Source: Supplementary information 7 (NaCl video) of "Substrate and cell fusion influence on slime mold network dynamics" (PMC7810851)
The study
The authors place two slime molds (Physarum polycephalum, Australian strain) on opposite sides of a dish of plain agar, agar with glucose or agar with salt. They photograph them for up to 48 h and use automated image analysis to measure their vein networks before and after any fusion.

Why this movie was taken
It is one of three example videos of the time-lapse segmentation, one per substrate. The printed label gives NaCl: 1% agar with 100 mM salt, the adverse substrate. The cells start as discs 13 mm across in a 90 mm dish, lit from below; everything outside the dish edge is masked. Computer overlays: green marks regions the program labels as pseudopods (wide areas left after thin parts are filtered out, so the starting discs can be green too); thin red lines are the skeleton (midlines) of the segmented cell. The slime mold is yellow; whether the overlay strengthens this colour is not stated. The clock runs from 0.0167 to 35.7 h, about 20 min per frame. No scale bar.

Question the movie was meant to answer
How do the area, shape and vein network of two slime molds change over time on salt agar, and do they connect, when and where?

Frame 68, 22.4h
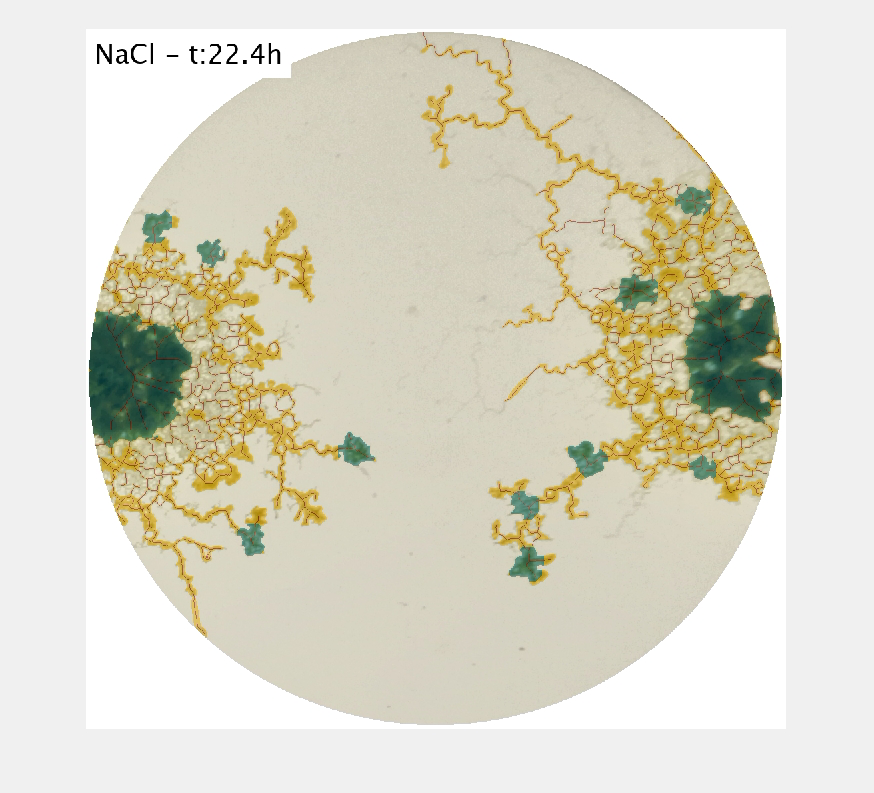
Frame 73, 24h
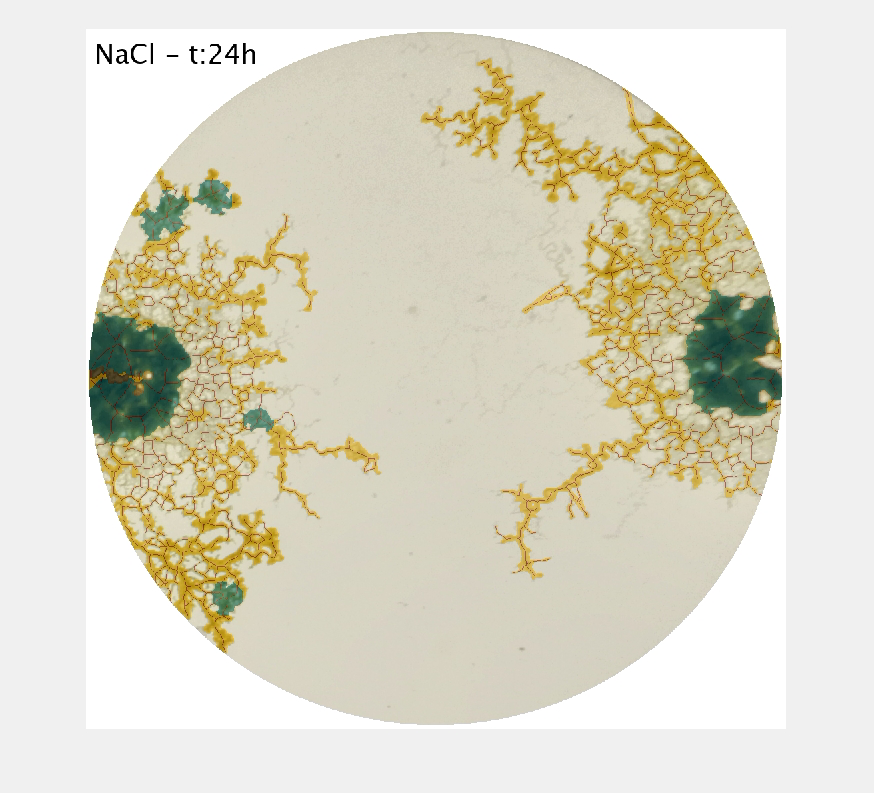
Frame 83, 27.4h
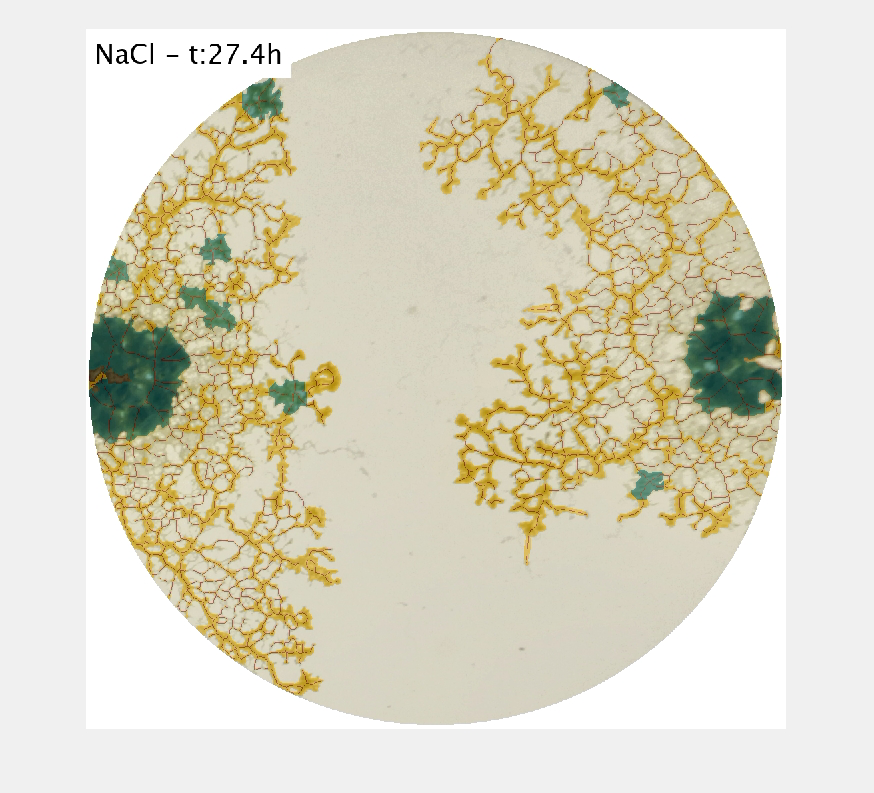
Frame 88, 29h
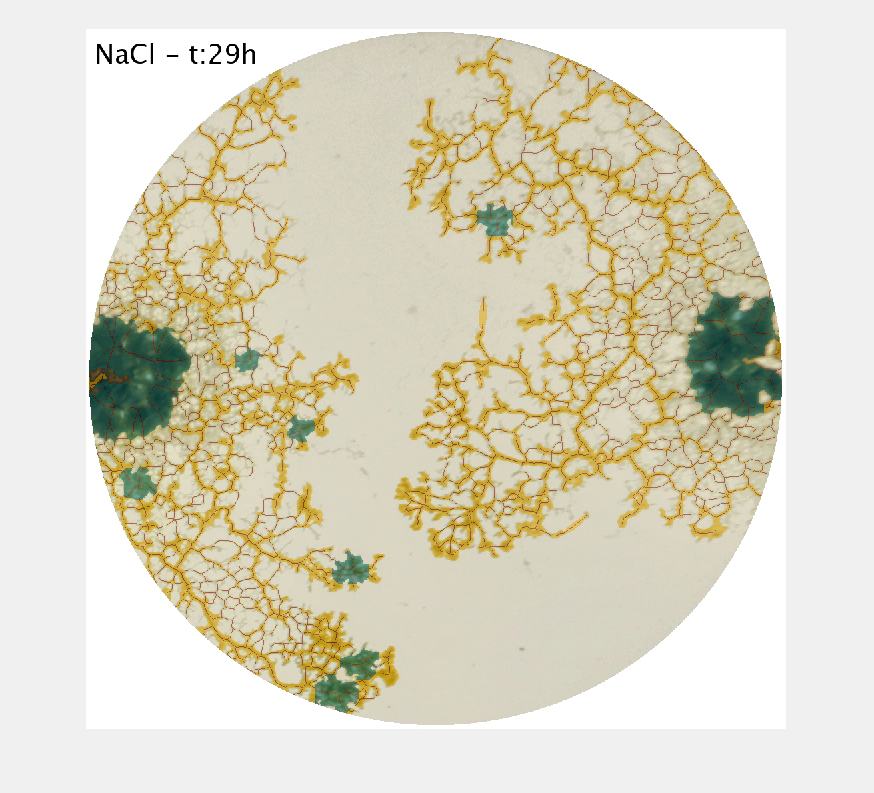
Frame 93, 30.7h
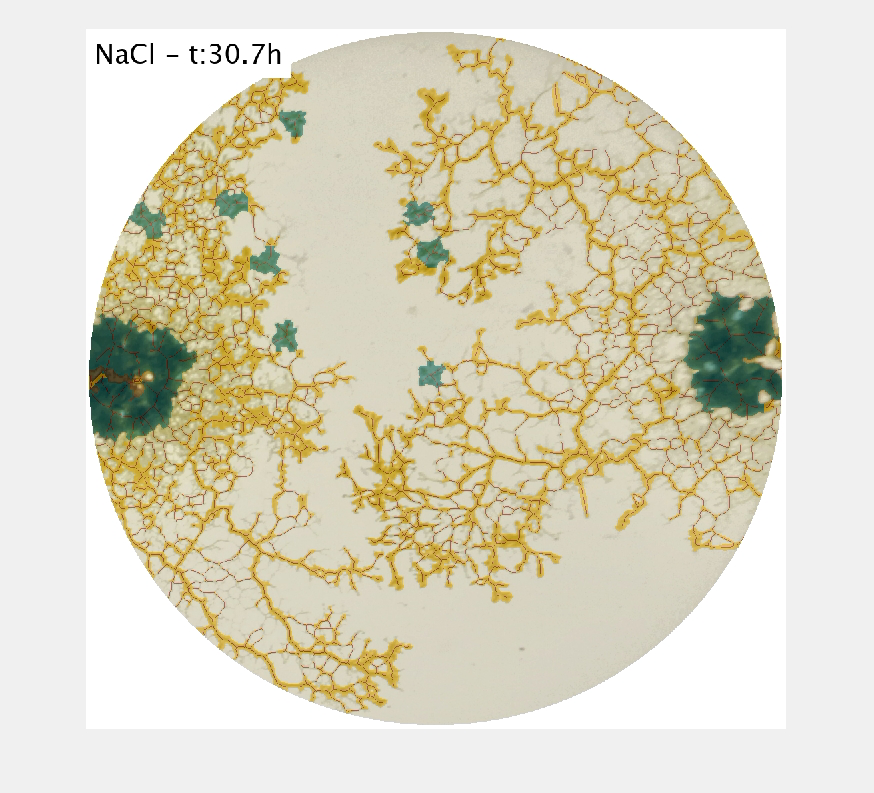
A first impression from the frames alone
The second expansion regrows from retained veins and leaves a bay over the fully emptied trails. Seen: the right-hand cell emptied its inner lobe and loop by about 22-24 h, leaving faint traces. When it re-expanded at 24-29 h, growth was concentrated at the upper vein and the lower inner strand, both still occupied at 24 h. The network became C-shaped, with an open bay over much of the emptied zone, and the upper front entered that bay only from about 30 h. Established: plasmodia usually avoid their own slime, but earlier work on 100 mM NaCl reported a preference for explored ground. Inference: this within-cell contrast suggests that a surviving vein, more than slime buffering the salt, determined where regrowth occurred. The notes describe the regrown route but not the matching unfilled bay.

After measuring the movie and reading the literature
Slime mold refills abandoned ground unevenly on salt
In one salt dish, one slime mold abandoned the middle of its territory and then grew back into it unevenly, and of four surviving veins that could be followed only one clearly regrew along its length, so this movie does not show that surviving veins decide where regrowth happens.

This rests on one cell in one dish. The tests that would decide the cause, cutting surviving veins or comparing many salt dishes, cannot be run on this movie, and one of my own measurements goes against my reading.

What is seen. The right-hand slime mold withdrew from the middle of its territory: coverage fell from 84% at 17 h to nothing at 25 h. The faint lines left there do not move and slowly fade, so I detect no living strands; this matters because the yellow is an added overlay. It then grew back unevenly, for a while in a C shape. The upper half of the emptied zone refilled more slowly than the lower half although it lay nearer to living cell.

What was overstated. By 29 h about three quarters of the zone lay inside the regrown outline, though only 36% and 54% of the two halves by a finer measure. Refilling of the upper half had begun before 27 h, not only from about 30 h.

Did surviving veins decide where growth returned? Of four retained veins that could be followed, one sprouted along its length, one shortened from 22.7 to 17.3 mm before a fan rose near its base, and two died without a fan. By frame 88 ground beside the plain body edge had refilled about as well as ground beside the upper vein, and better than ground beside the lower strand when measured from frame 73. Some numbers lean the first reader's way: early on the upper vein led the body edge, and ground nearest the lower strand was over-represented in early refilling. The claim is not supported, but not excluded.

Was emptied ground avoided? Across the whole cell, at equal distance, it was refilled more than fresh agar from 24 h and equally from about 26 h. In the middle zone alone it was refilled less, by 0.11 to 0.20, in 6 of 6 comparisons, 3 with intervals excluding zero. The result depends on where one looks, so this dish gives no general preference.

The ordinary reading, about 60% likely, is the known retreat-and-regrow cycle, with the bay left between two unequal fans. The same group reported in 2019 that slime molds on 100 mM salt re-enter explored ground more than on other agars (PMC6817824). The source paper mentions refinement and pruning, but what I read of it, including figures 1, 3, 4, 5, 15 and 17, does not map this event. Neither the plain-agar nor the glucose movie shows a comparable pre-fusion regrowth. What is left as new is the unevenness within one cell, cause unknown.

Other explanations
1. Surviving veins fix where regrowth occurs (first reader). Of 4 retained veins followed, 1 sprouted along its length (upper vein), 1 withdrew first and then a fan rose near its base (lower strand), and 2 died without a fan: the left cell's long strand, present at frames 62-80 and gone by frame 83 (box area 1704 to 330 px), and a thin vein in the bay that lasted to about frames 72-76. For: by frame 80 the upper-vein band led the body margin (61% against 43%, finer mask 52% against 33%), and bay ground nearest the lower strand made up 32% of what was filled by frame 84 but 24% of the bay. Against: the lower-strand band was the slowest at frame 80 (10%) and still lowest at frame 88 with frame 73 as start; starting from frame 76 the three bands are closer (63%, 82%, 73%). About 20%.
2. Avoidance of its own slime leaves the bay. For: the middle-zone deficit, and the nearer upper half filling more slowly. Against: the whole-cell comparison is positive or null, and 95% of the lower half was inside the outline by frame 88. About 15%.
3. Imaging artefact. The yellow is an overlay and fading thin veins escaped the authors' simple binarisation; straight wedges look like overlay artefacts (inference). Against: bay traces are static and fading. About 5%.

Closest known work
PMC6817824 (opened, passages), the nearest: same group, 100 mM NaCl agar, 20 replicates per treatment; defines primary growth, refinement and secondary growth per pixel and finds the highest tendency to reoccupy explored ground on salt. Same: retreat and regrowth over slime on salt. Differs: no split of explored ground by surviving vein, and no map of where regrowth fails. Left as new: only the within-cell unevenness, in one cell. PMC10770251 (opened, passages): review citing Reid 2012 (avoidance of own slime) and Kramar and Alim 2021 (tube diameter as memory of food); about food, not salt retreat. PMC11879620 (opening of abstract only): salt raises slime viscosity and slows expansion.

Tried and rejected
Against my reading: middle zone, emptied ground refilled less than virgin ground in 6 of 6 comparisons in a check (interval clearly excludes 0 in 3), and less in 2 of 2 in a check (1 excludes 0); upper-vein band ahead of body margin at frame 80; strand share 32% of filled against 24% of bay. For or neutral: whole right cell positive or null; wall zone removed, +0.24 to +0.29 from frame 73, about 0 from frame 78. A check ran some comparisons to frame 90, so a check repeats them to frame 88 and outside the closed outline. Checked: near-identical frames, none; hidden strands in the bay, none detected; four closing radii, order kept, absolute fill not. Not run: cutting veins, other salt replicates, raw unoverlaid frames (not available). Limits: hand-set boxes and y=330 split; the whole-cell sample includes ground that never came within reach of a fan; one dish.

